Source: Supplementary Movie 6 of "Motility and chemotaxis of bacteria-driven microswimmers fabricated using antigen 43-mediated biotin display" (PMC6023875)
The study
The authors engineer Escherichia coli to display biotin on its surface through the outer-membrane protein antigen 43, so that cells bind streptavidin-coated plastic (PMMA) microparticles. They then study how these cell-particle pairs ("bacteriabots") swim and follow chemical gradients.

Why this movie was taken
It is the example of a bacteriabot made from one elongated cell and one particle; other movies show normal-length cells. Cells are motile wild-type (MG1655) E. coli carrying the biotin-display construct, lengthened with cephalexin, an antibiotic that blocks cell division (60 min before harvest). Green is EGFP in the bacteria; red is the fluorescent particle. Flagella are not labelled. Particles of 1.4 or 2.2 µm diameter were used in the study; which size is shown here is not certain. Single-panel widefield fluorescence time-lapse in liquid motility buffer, about 10 frames per second; the printed clock runs from 0.0 to 15.9 s over 170 frames. Scale bar 10 µm. Cells without a particle may also be in view.

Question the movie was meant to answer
How does an elongated cell with one attached particle move, and how are cell and particle oriented relative to that movement?

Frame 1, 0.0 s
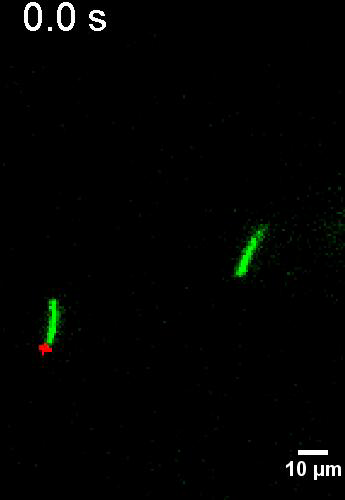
The bacteriabot here is a living motor coupled to inert cargo: an *E. coli* cell displays biotin on its surface through antigen 43, and the biotin grips a streptavidin-coated particle. *E. coli* normally swims by turning several helical flagella, which rise from motors scattered over the cell body and are powered by proton flow. Counterclockwise rotation bundles them behind the cell for a run, and clockwise switching of some motors loosens the bundle and causes a tumble. Cephalexin blocks septum formation while growth continues, so the cell becomes a filament. In other cephalexin-treated *E. coli*, flagella stay scattered along the body and their number rises with length (PMC5435708), so this cell probably carries more flagella, but also has more drag and is harder to turn. The movie asks whether such a cell can propel a particle, and whether the particle leads or trails.

The EGFP-filled cell carrying the particle is about 15 µm long, against roughly 2 µm for a normal cell, and slightly curved, so division was indeed blocked. The particle sits at one pole, close enough to suggest binding, though only shared movement will confirm it. A second, longer filament, at least 18 µm of it in view, has no visible particle and offers a rough unloaded comparison; its fading end probably tilts out of focus. With flagella unlabelled, one frame cannot reveal swimming or which pole leads.

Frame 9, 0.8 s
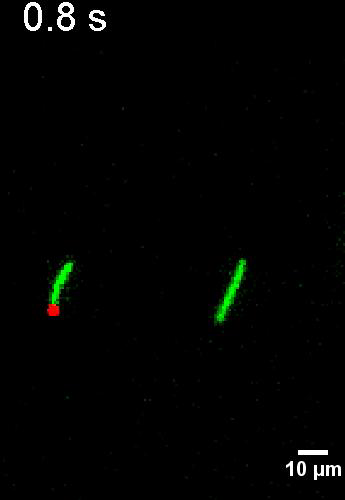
The cell is in a smooth run, pushing its free pole forward and towing the particle at the rear pole. Cell and particle advance together by about 13 µm in 0.8 s, roughly 16 µm/s, which strongly supports a firm attachment. The unloaded filament travels lengthwise in nearly the opposite direction at a similar speed, so bulk flow cannot explain both tracks; each cell is swimming.

The loaded cell's bow flips from side to side while the particle shifts around its pole. A stiff, curved body rolling about its long axis would look like this, as expected when the cell counter-rotates to balance flagellar torque. At about 10 frames per second, the true rolling rate could be missed. The flagella probably bundle along the body and extend rearward past the particle. Neither cell shows a sharp turn, so there is no sign of a tumble.

The unloaded filament, now fully in focus, measures about 23 µm, half as long again as the loaded cell, so it is an imperfect drag comparison.

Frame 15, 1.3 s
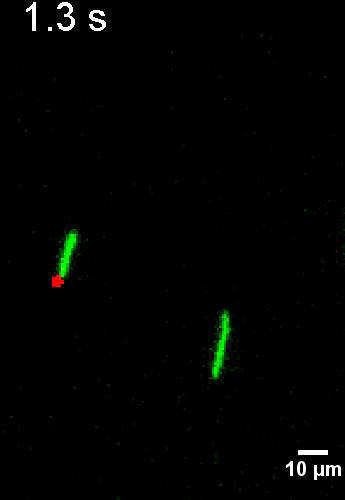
The loaded cell is still in one uninterrupted run, free pole leading and particle trailing. It covers about 10 µm at roughly 17 µm/s, so its flagellar thrust is holding steady against the combined drag of filament and cargo. The body's bow first reverses from one frame to the next, then looks nearly straight, while the particle's offset alternates with it before settling. This fits a rigid, curved cell making about half a turn between exposures (near 5 Hz, or a faster alias), with the bow drifting into the viewing direction, rather than a cell that bends and relaxes. The particle is probably locked off-axis on the pole and carried around with it.

The unloaded filament now swims nearly twice as fast, about 33 µm/s and easing toward the end, so the similar speeds I noted earlier do not hold here. Particle drag may contribute, but flagellar number, body curvature and depth could too. Neither cell tumbles.

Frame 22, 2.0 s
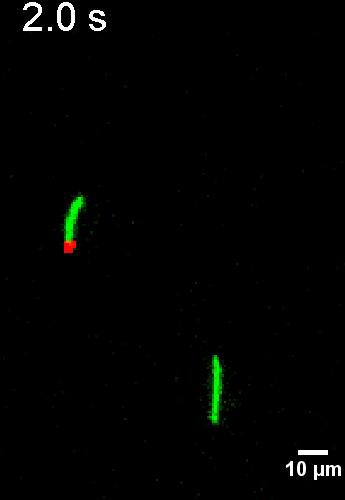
The loaded cell keeps running, with its free pole leading and the particle trailing. It covers about 12 µm at roughly 18 µm/s, matching its earlier speed, so the bundle is probably intact and its thrust steady. The particle keeps pace at the rear pole, alternating between in line with the body and offset, while the bow appears, reverses and ends in clear profile. That still favours a rigid curved cell rolling. However, the bow now sometimes stays on one side in neighbouring frames, so the half-turn per exposure (5 Hz) I suggested does not hold steadily, and the true rate remains unresolved.

The unloaded filament slows from about 25 to 17 µm/s and its axis swings by about 10° without a tumble. Its apparent length barely changes, so steep tilting is an unlikely cause; one or more flagella may have left the bundle, or motor output may have dropped. Because it now swims no faster than the loaded cell, its earlier lead cannot be credited simply to lacking cargo.

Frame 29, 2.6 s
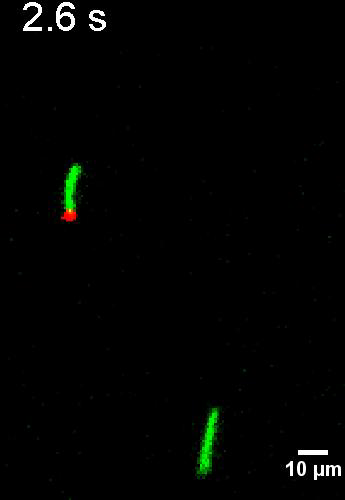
The loaded cell keeps running, free pole leading and particle trailing, about 11 µm at roughly 17 µm/s, so thrust and drag remain in balance. Its body swings like a skipping rope: the mid-body bulges first to one side, then the other, while the line from leading tip to particle changes little. Whichever way the bow faces in profile, the particle lies toward the concave side. That fixed geometry strengthens the case for a rigid curved cell rolling with its cargo locked on by many biotin–streptavidin bonds; a loosely tethered particle would probably lose this phase relationship. The rolling rate remains unresolved.

The unloaded filament recovers, covering about 18 µm at roughly 28 µm/s as its axis turns smoothly by about 10°. Its slowing was therefore transient: a stray flagellum may have rejoined the bundle, though changed motor output or depth is possible. It again outpaces the loaded cell, but its own variability still prevents attributing the gap to cargo. Neither cell tumbles.

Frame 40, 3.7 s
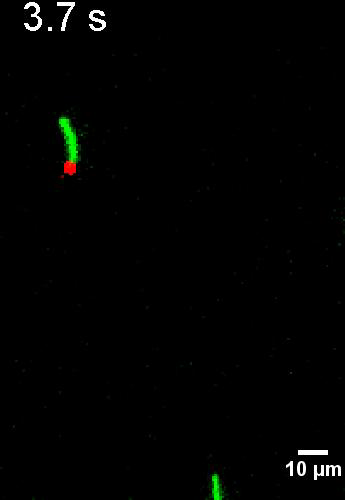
The loaded cell is still in its single run, now nearly 4 s without a tumble, with free pole leading and particle trailing. It covers about 16 µm at roughly 15 µm/s, slightly below its earlier pace, but that dip is too small to separate from the roll-driven shifts of its ends. The run is not straight: averaged over the roll, the body axis has turned about 30° in one direction since about 1.6 s, nearly half of it in this interval, and the path bends with it. Thrust slightly off the body axis or drag from a nearby surface could steer an intact run like this. The bow flattens, then returns and reverses repeatedly, once within a single 0.1 s frame, and the particle again sits toward the concave side whenever the curve is in profile. This is the same rigid, rolling cell with its cargo locked on.

The unloaded filament nearly halts for about 0.2 s, falling to roughly 5-8 µm/s, swings its axis by about 25°, then regains 25-30 µm/s on the new heading as its front leaves the field. Its rear end later follows the new heading, so this is a real turn rather than roll wobble. A few motors may have switched to clockwise, loosening part of the bundle; a long body also resists sharp reorientation. Unlabelled flagella leave that unproven.

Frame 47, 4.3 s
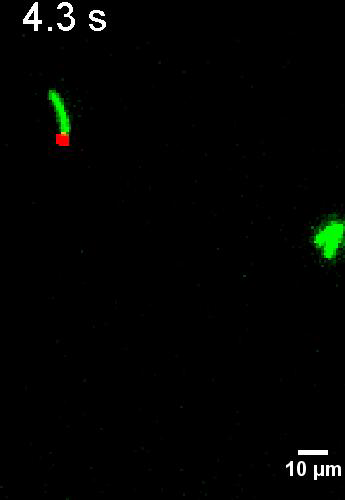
The loaded cell continues its single run, free pole ahead and particle behind, advancing about 10 µm at roughly 15 µm/s. Its bow still reverses between profiles with the particle on the concave side, so rolling and firm attachment hold, again without a tumble. The unloaded filament swims out of view, ending that comparison.

A bright, lobed EGFP-positive body, at least 10 µm across, now enters opposite the loaded cell. It is probably a cluster of cells, since antigen 43 is known to make *E. coli* stick together and the display construct may retain that ability; a sharply folded filament or overlapping cells could look similar. Its edge moves inward at about 20 µm/s, then nearly stops while a second lobe swings into view. This resembles turning more than a straight run, perhaps because flagella on differently oriented cells push against one another. It is still cut off by the edge, so its cell number and any bound particle remain unknown.

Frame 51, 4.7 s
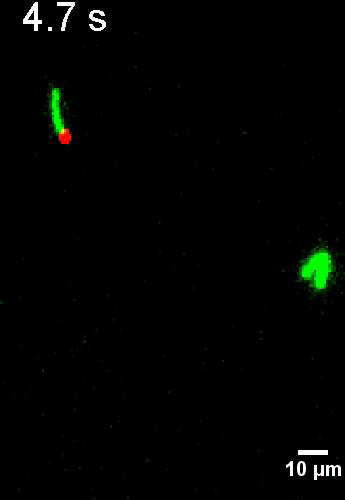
The loaded cell has all but stopped, ending its long run. It moves only about 1 µm in 0.4 s (2-3 µm/s), and its heading and apparent length barely change, so steep tilting is unlikely. The bow passes from one side through nearly straight to the other more gradually, with the particle again on the concave side, so the cell still rolls with its cargo locked on. Propulsion has probably failed: some motors may have switched to clockwise and loosened the bundle, while drag on the long body resisted reorientation. Brief surface contact could also hold it.

The other EGFP-positive body covers about 11 µm (27 µm/s), so this halt is local to the loaded cell. It resolves into a V with no visible particle, open end leading, alternating with a compact profile as it probably rolls. That suggests two joined filaments or one folded filament, and corrects my earlier view that it was mainly turning: its flagella now produce net thrust.

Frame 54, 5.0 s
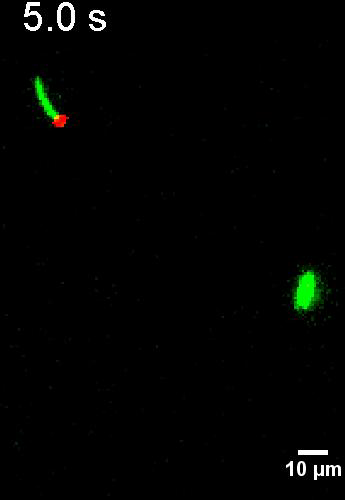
The loaded cell has restarted its motor and swims off on a new heading, so its halt worked as a pause and small reorientation, much like a weak tumble. Its leading free pole swings sideways first, turning the body axis by about 15-20°. Cell and particle then advance together, covering about 6 µm over 0.3 s (roughly 20 µm/s), with the particle still trailing. Flagella that left the bundle may have turned the body before rejoining it. Quick recovery makes lasting adhesion unlikely, but a brief brush with the surface could also have turned the cell. The turn is modest, as expected for a long body with high rotational drag, and some of it may be roll wobble. The bow reverses with the particle again on its concave side, so the attachment survived.

The V-shaped pair or folded filament keeps swimming open end first, at about 26 µm/s. It alternates between open and compact profiles in successive frames, which supports a rigid body rolling rather than arms opening and closing.

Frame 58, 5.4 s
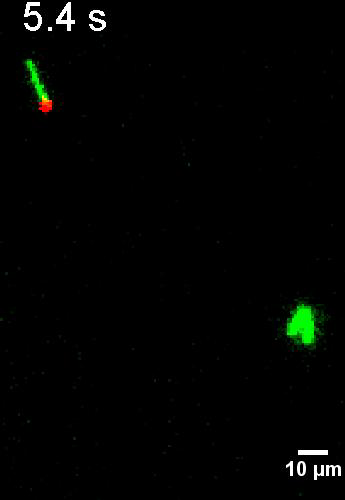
The loaded cell has settled into a sustained run on its new heading. Over 0.4 s, cell and particle move lengthwise by about 6-7 µm (roughly 17 µm/s), back to the speed before the halt, with the free pole leading and the particle trailing. The pause therefore left no lasting loss of thrust, and the flagella have probably re-formed a bundle. The body axis shifts by less than 10°, no more than roll wobble. The bow again reverses in nearly every frame before flattening, as expected if this rigid, curved cell has returned to its earlier fast roll.

The V-shaped body covers about 11 µm at roughly 28 µm/s, open end first. Its compact profile and its lopsided one, with the same arm short, each recur after 0.3 s, whereas a half-turn would swap the arms' sides. A full roll of about 3 Hz, or a faster alias, would explain this, though only one cycle is covered. Its unequal arms move together, so the join is probably stiff.

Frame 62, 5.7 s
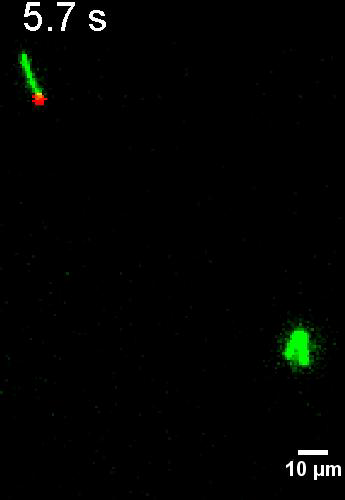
The loaded cell loses thrust again, so the sustained run I described at 5.4 s was called too early. Cell and particle advance only about 3 µm in nearly 0.4 s (roughly 8 µm/s, half the earlier pace), with the free pole still leading. Apparent length and body axis barely change, which argues against steep tilting or a full tumble. The pair also drifts somewhat sideways to its axis, though roll wobble could produce much of that. Some flagella have probably left the bundle while others keep pushing; contact with a surface could also slow it. The bow takes about two frames to reverse, with the particle again on the concave side, so the cell still rolls with its cargo locked on.

The V-shaped body also eases, from about 28 to 21 µm/s, open end first. Its lopsided profile, with the same arm short, returns clearly after about 0.4 s rather than 0.3 s, so it may be rolling more slowly, but sampling is too coarse to be sure.

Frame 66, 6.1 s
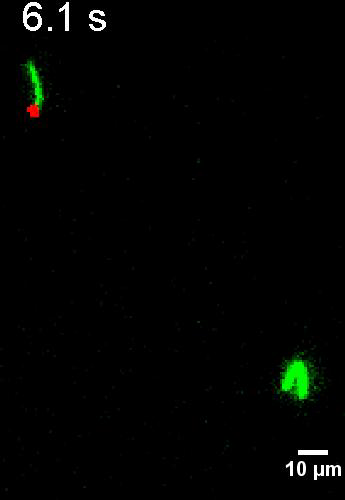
The loaded cell has reversed, so the particle now leads and the free pole trails. Cell and particle first barely move for about 0.1 s, then back up together by about 4 µm in 0.3 s (roughly 14 µm/s), close to the earlier forward pace. The thrust loss at 5.7 s therefore looks like the start of a reversal. The body did not swing around: its axis shifted only about 15°, partly roll wobble. Flagella have probably regrouped toward the free pole and now push the other way; filamentous *E. coli* are known to stop and back up when drag prevents a tumble. The bow still reverses over a few frames with the particle on its concave side, so the bond holds under pushing as well as towing.

A sudden current is unlikely, because the V-shaped body, already heading this way, quickens only from about 21 to 26 µm/s. Its lopsided profile recurs after another 0.4 s, consistent with a roll near 2.5 Hz or a faster alias.

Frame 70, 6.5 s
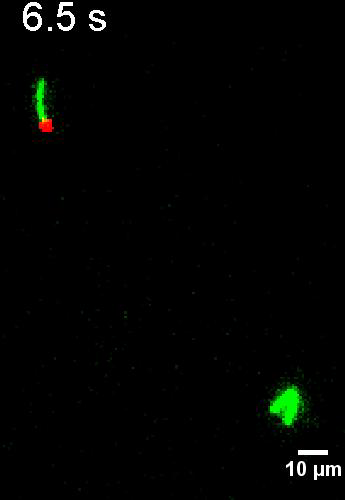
The loaded cell keeps swimming in reverse, so this is now a sustained particle-first run rather than a brief backward step. Cell and particle move together about 6-7 µm in 0.4 s (roughly 16 µm/s, much like its free-pole-first pace), and the body axis hardly changes. Either pole can therefore lead, as expected if flagella spread along the filament can bundle toward either end. The bow now takes nearly 0.4 s to pass through straight and reverse, so the cell may be rolling more slowly than in its earlier runs, although a faster alias is possible; much of its sideways shift probably comes from this roll. The particle again ends on the concave side, still locked on.

The V-shaped body advances about 9 µm (22 µm/s), open end first. It passes from open to compact to open with the short arm on the opposite side, then compact and back, a full roll in quarter-turns. This strengthens the estimate near 2.5 Hz, aliasing aside.

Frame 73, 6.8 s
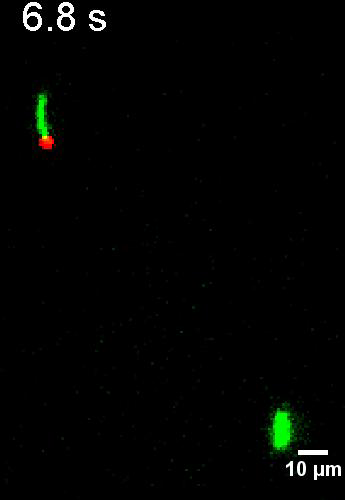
The loaded cell holds its particle-first run, now about 0.7 s old, so reverse thrust is as steady as forward thrust was. Cell and particle advance together by about 5-6 µm in 0.3 s (roughly 19 µm/s, at least its free-pole-first pace), with no halt or tumble, so a particle at the leading pole does not obviously slow it. The bow passes from one side through straight to the other and back within these 0.3 s, about one full roll at 3 Hz or a faster alias. The slower rolling I suggested at 6.5 s therefore does not persist. The particle again sits on the concave side whenever the curve is in profile, so the bond still holds under pushing.

The V-shaped body covers about 8 µm (roughly 28 µm/s), open end first. Its profile alternates between open and compact in successive frames, still fitting quarter-turns near 2.5 Hz. Its unequal arms look nearly equal in the last open view, so arm length alone is a weaker phase marker than I implied.

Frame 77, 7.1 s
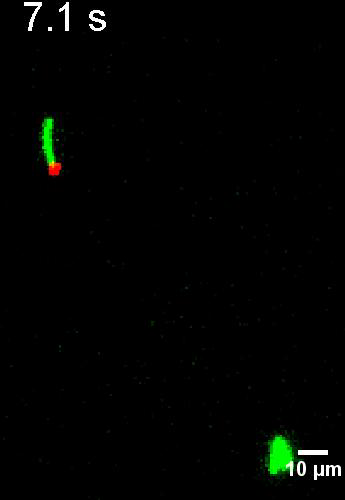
The loaded cell's reverse run strengthens. Cell and particle advance together, particle first, by about 8-9 µm in just under 0.4 s (roughly 22-23 µm/s), faster than most of its free-pole-first swimming at 15-18 µm/s, so pushing does not visibly slow it. More flagella may have joined the bundle at the free pole, or a bundle trailing there may work better without a particle beside it. A change in distance from a surface could also raise speed, and there is a hint of one: the cell's EGFP signal, about a quarter weaker from roughly 5 to 6.5 s, has recovered as it speeds up, so its depth has probably shifted. A steady drift of only about 3 µm/s along this direction could also separate the two run speeds. The bow reverses in every frame, close to half a turn per exposure (near 5 Hz, or an alias), so the cell may also be rolling faster, as greater bundle torque would predict. The particle again stays on the concave side.

The V-shaped body covers about 9 µm, open end first, easing from about 28 to 23 µm/s while the loaded cell quickens, so a newly rising shared current does not explain the gain. It still alternates between compact and open profiles, consistent with rolling.

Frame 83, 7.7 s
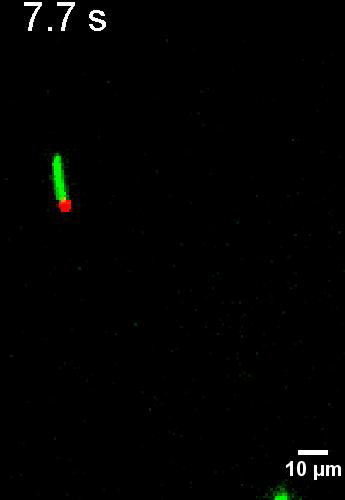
The loaded cell sustains its strengthened reverse run, now about 1.6 s long, still pushing the particle ahead. Cell and particle advance together, mostly lengthwise, by about 12-13 µm in just under 0.6 s (roughly 22 µm/s) without pausing, so the bundle at the free pole is probably intact. The bow reverses in nearly every frame but grows shallower until the body looks almost straight. A rigid, curved cell turning slightly more or less than half a roll per exposure (near 5 Hz, or an alias) would drift into the viewing direction like this. The particle stays on the concave side while the curve shows.

The V-shaped body nearly leaves view at roughly 30 µm/s, up from 23. The loaded cell does not quicken with it, so that gain was probably its own thrust.

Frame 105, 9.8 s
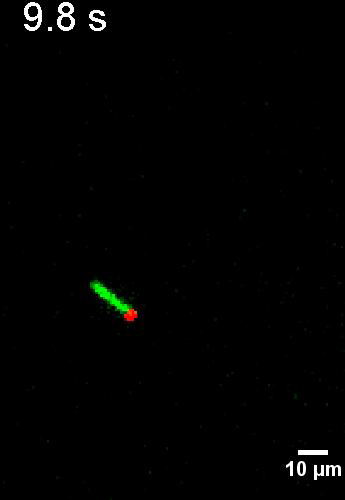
The loaded cell sustains its particle-first run for more than 3 s in total, then loses thrust and pivots. Until about 9.4 s, cell and particle hold roughly 20-25 µm/s, while the body axis turns smoothly by about 20° and the path curves the same way. Full speed through a gradual turn suggests an intact bundle pushing slightly off-axis, or drag from a nearby surface, which is known to bend *E. coli* runs into arcs.

Over the last 0.4 s the cell slows to about 10 µm/s and its axis turns another 20° or so, the trailing free pole swinging out sideways. Its apparent length hardly changes, so steep tilting is unlikely. Flagella have probably left the bundle near that pole, as in the pause at 5.0 s; surface contact remains possible. Whether this becomes a new heading or another reversal is not yet clear.

The roll falters with the thrust. The bow reverses in every frame during the fast run, then stays on one side for about 0.3 s as the cell slows, as it also lingered at the 4.7 s halt and the first reversal. A weaker bundle torque would slow swimming and body roll together; frame-rate aliasing still hides the absolute rate. The particle keeps to the concave side throughout, so the bond holds. The V-shaped body is gone, removing the check on drift.

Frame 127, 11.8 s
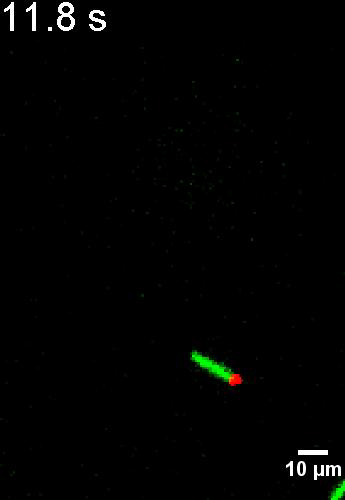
The loaded cell regains thrust and keeps pushing its particle ahead, so the slowdown at 9.8 s was a brief falter rather than the start of another reversal. From about 10 µm/s, cell and particle recover to roughly 18 µm/s by 10.2 s and reach about 22-25 µm/s near the end, together covering about 41 µm. One or more flagella probably left the bundle and rejoined it, while the rest kept enough thrust to preserve direction; release from brief surface contact is also possible.

The body axis turns only another 10° or so, and the path bends with it, as expected if drag on the long body resists sharp reorientation. Particle-first travel has now lasted about 5.7 s, longer than the opening free-pole-first run, so neither orientation is merely transient. The particle stays on the concave side as the bow appears on either side, so the rigid attachment still holds.

Another elongated EGFP-positive cell, or part of a group, appears at the edge; its heading is not yet known.

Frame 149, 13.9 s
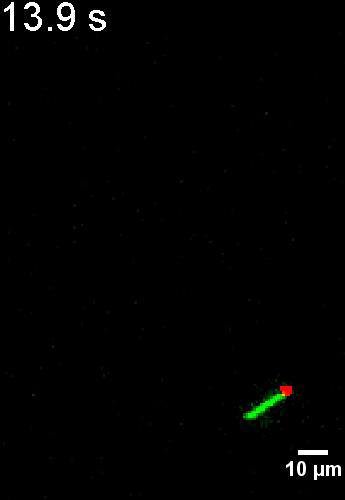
The loaded cell ends its roughly 7 s particle-first run with a second reversal, and the free pole now leads again. It first pushes on at about 25 µm/s, then loses thrust from about 12.5 s, falling to roughly 9-12 µm/s. As it stalls near 13.2 s its axis turns fastest: the free pole swings out sideways by about 40° within 0.4 s while the particle end stays almost in place. The bow lingers on each side for about 0.3 s, so the roll slows as well. By 13.5 s cell and particle back up together at nearly 20 µm/s, then slow to roughly 5-10 µm/s, so the new bundle may not be stable yet. Apparent length stays constant, so tilting is unlikely, but the EGFP signal weakens by about a fifth, as around the first reversal, so the cell has probably shifted slightly in depth.

Flagella probably left the bundle at the free pole, turned that end, then regrouped toward the particle; such stops and reversals are the usual way elongated *E. coli* end their runs (PMC5435708). The body axis swings about 60° overall, against 15° in the first reversal, so a long body resists reorientation less strictly than I implied. Travel turns by roughly 130°, tumble-like in effect. The particle stays bound through the turn.

The edge cell leaves view, and a faint, out-of-focus cell crosses on an unrelated heading, arguing against a shared current.

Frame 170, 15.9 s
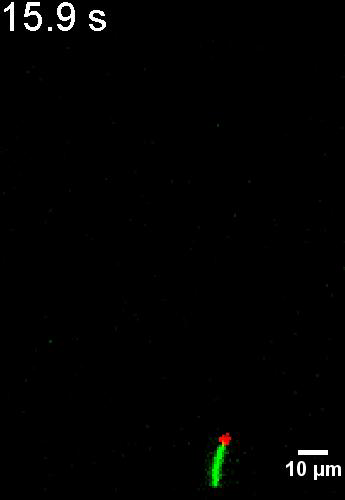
The loaded cell turns its unsteady second reversal into a sustained run, with the free pole leading and the particle trailing until the clip ends. Cell and particle swim about 25 µm in 2 s, starting near 8 µm/s and then mostly at 12-18 µm/s. The bundle has probably re-formed toward the particle, though not as effectively as in the faster particle-first run; without another cell in view, drift cannot be excluded. The bow often stays on one side for two to four frames instead of reversing in each, so the cell is probably also rolling more slowly than at full speed, as weaker bundle torque would predict, aliasing aside.

The body axis turns about 45° in one direction, fastest near the end, and the path bends with it while apparent length holds. Continued thrust makes this a curved run rather than a tumble, perhaps from off-axis push or a nearby surface.

The bow shows on either side with the particle toward the concave side, so the bond still holds. Across the movie this rigid pair spent roughly 8 s free-pole-first and 7 s particle-first: the particle stays at one pole, but does not fix which pole leads.

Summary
An elongated *E. coli* cell, about 15 µm long because cephalexin blocked its division, acts as the motor for a particle gripped by surface biotin at one pole. Unlabelled flagella probably bundle behind the cell, which rolls in counter-rotation. Its curved body shows this roll as a bow that keeps reversing, with the particle on the concave side.

From 0 to about 4.3 s the cell swam free pole first at 15–18 µm/s, trailing the particle and turning gradually by about 35°. It nearly stopped around 4.5 s, restarted by 5.0 s on a heading about 15–20° different, and lost thrust again near 5.7 s. By 6.1 s it had reversed, barely turning its body, and pushed the particle ahead for about 7 s, often at 20–25 µm/s, faltering briefly near 9.8 s. After slowing from 12.5 s it pivoted and reversed again by 13.5 s, then swam free pole first along a curve, mostly at 12–18 µm/s, until 15.9 s. The particle stayed bound throughout.

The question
The cell moves mainly lengthwise, in runs broken by slowdowns, reversals and gradual turns, with the particle fixed slightly off-axis at one pole. Either pole can lead: the particle trails at 0–5.7 s and from about 13.3 s, and leads from about 6 to 13 s. The frames at 3.7, 7.1 and 15.9 s show these three phases, once motion between frames is considered. This run-and-stop/reverse pattern is what bare cephalexin-elongated *E. coli* are known to do (PMC5435708), so the cargo need not be its cause.

The movie answers the question clearly for this one cell, and only partly for elongated bacteriabots in general. One pair cannot show which orientation is commoner or how much the particle slows swimming. The bundle's position and the true roll rate remain unresolved.

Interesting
1. *Backing up without turning around.* The cell reversed near 6 s with only about 15° of axis change, suggesting that flagella along the filament can bundle toward either pole. The reversal is certain; the mechanism is probable. Flagellar dye with fast imaging would test it. Smooth-swimming (Δ*cheY*) filaments should rarely reverse if motor switching is the cause, but Δ*cheY* *E. coli* can reverse without switching when jammed (PMC7326100), so that comparison must be made away from surfaces and neighbours.

2. *Roll and thrust falter together.* The bow reversed in nearly every frame during fast runs, but lingered on one side at the 4.5 s halt, both reversals, the 9.8 s falter and much of the slower last run. Loss of bundle torque would slow both swimming and rolling. The link is clear in this cell; the absolute rates are not, because of aliasing. Faster imaging would settle them.

3. *Faster when pushing.* Particle-first swimming (median about 21 µm/s) exceeded free-pole-first swimming (about 17, later 13 µm/s). A particle beside the bundle might impair it, but flow, surface distance or chance could explain the gap; the cell's EGFP signal weakened around both reversals, so its depth probably did change. Confidence is low. Measuring many cells in both orientations, with passive tracers and controlled depth, would separate these.

4. *A swimming V.* From 4.7 to 7.7 s, a V-shaped EGFP-positive body swam open end first at 21–30 µm/s, apparently rolling as a rigid unit. It may be two cells joined by antigen 43, or one folded filament. Net swimming is well supported; its makeup is not. A membrane stain, mixed two-colour cells and an adhesion-deficient construct could distinguish these.

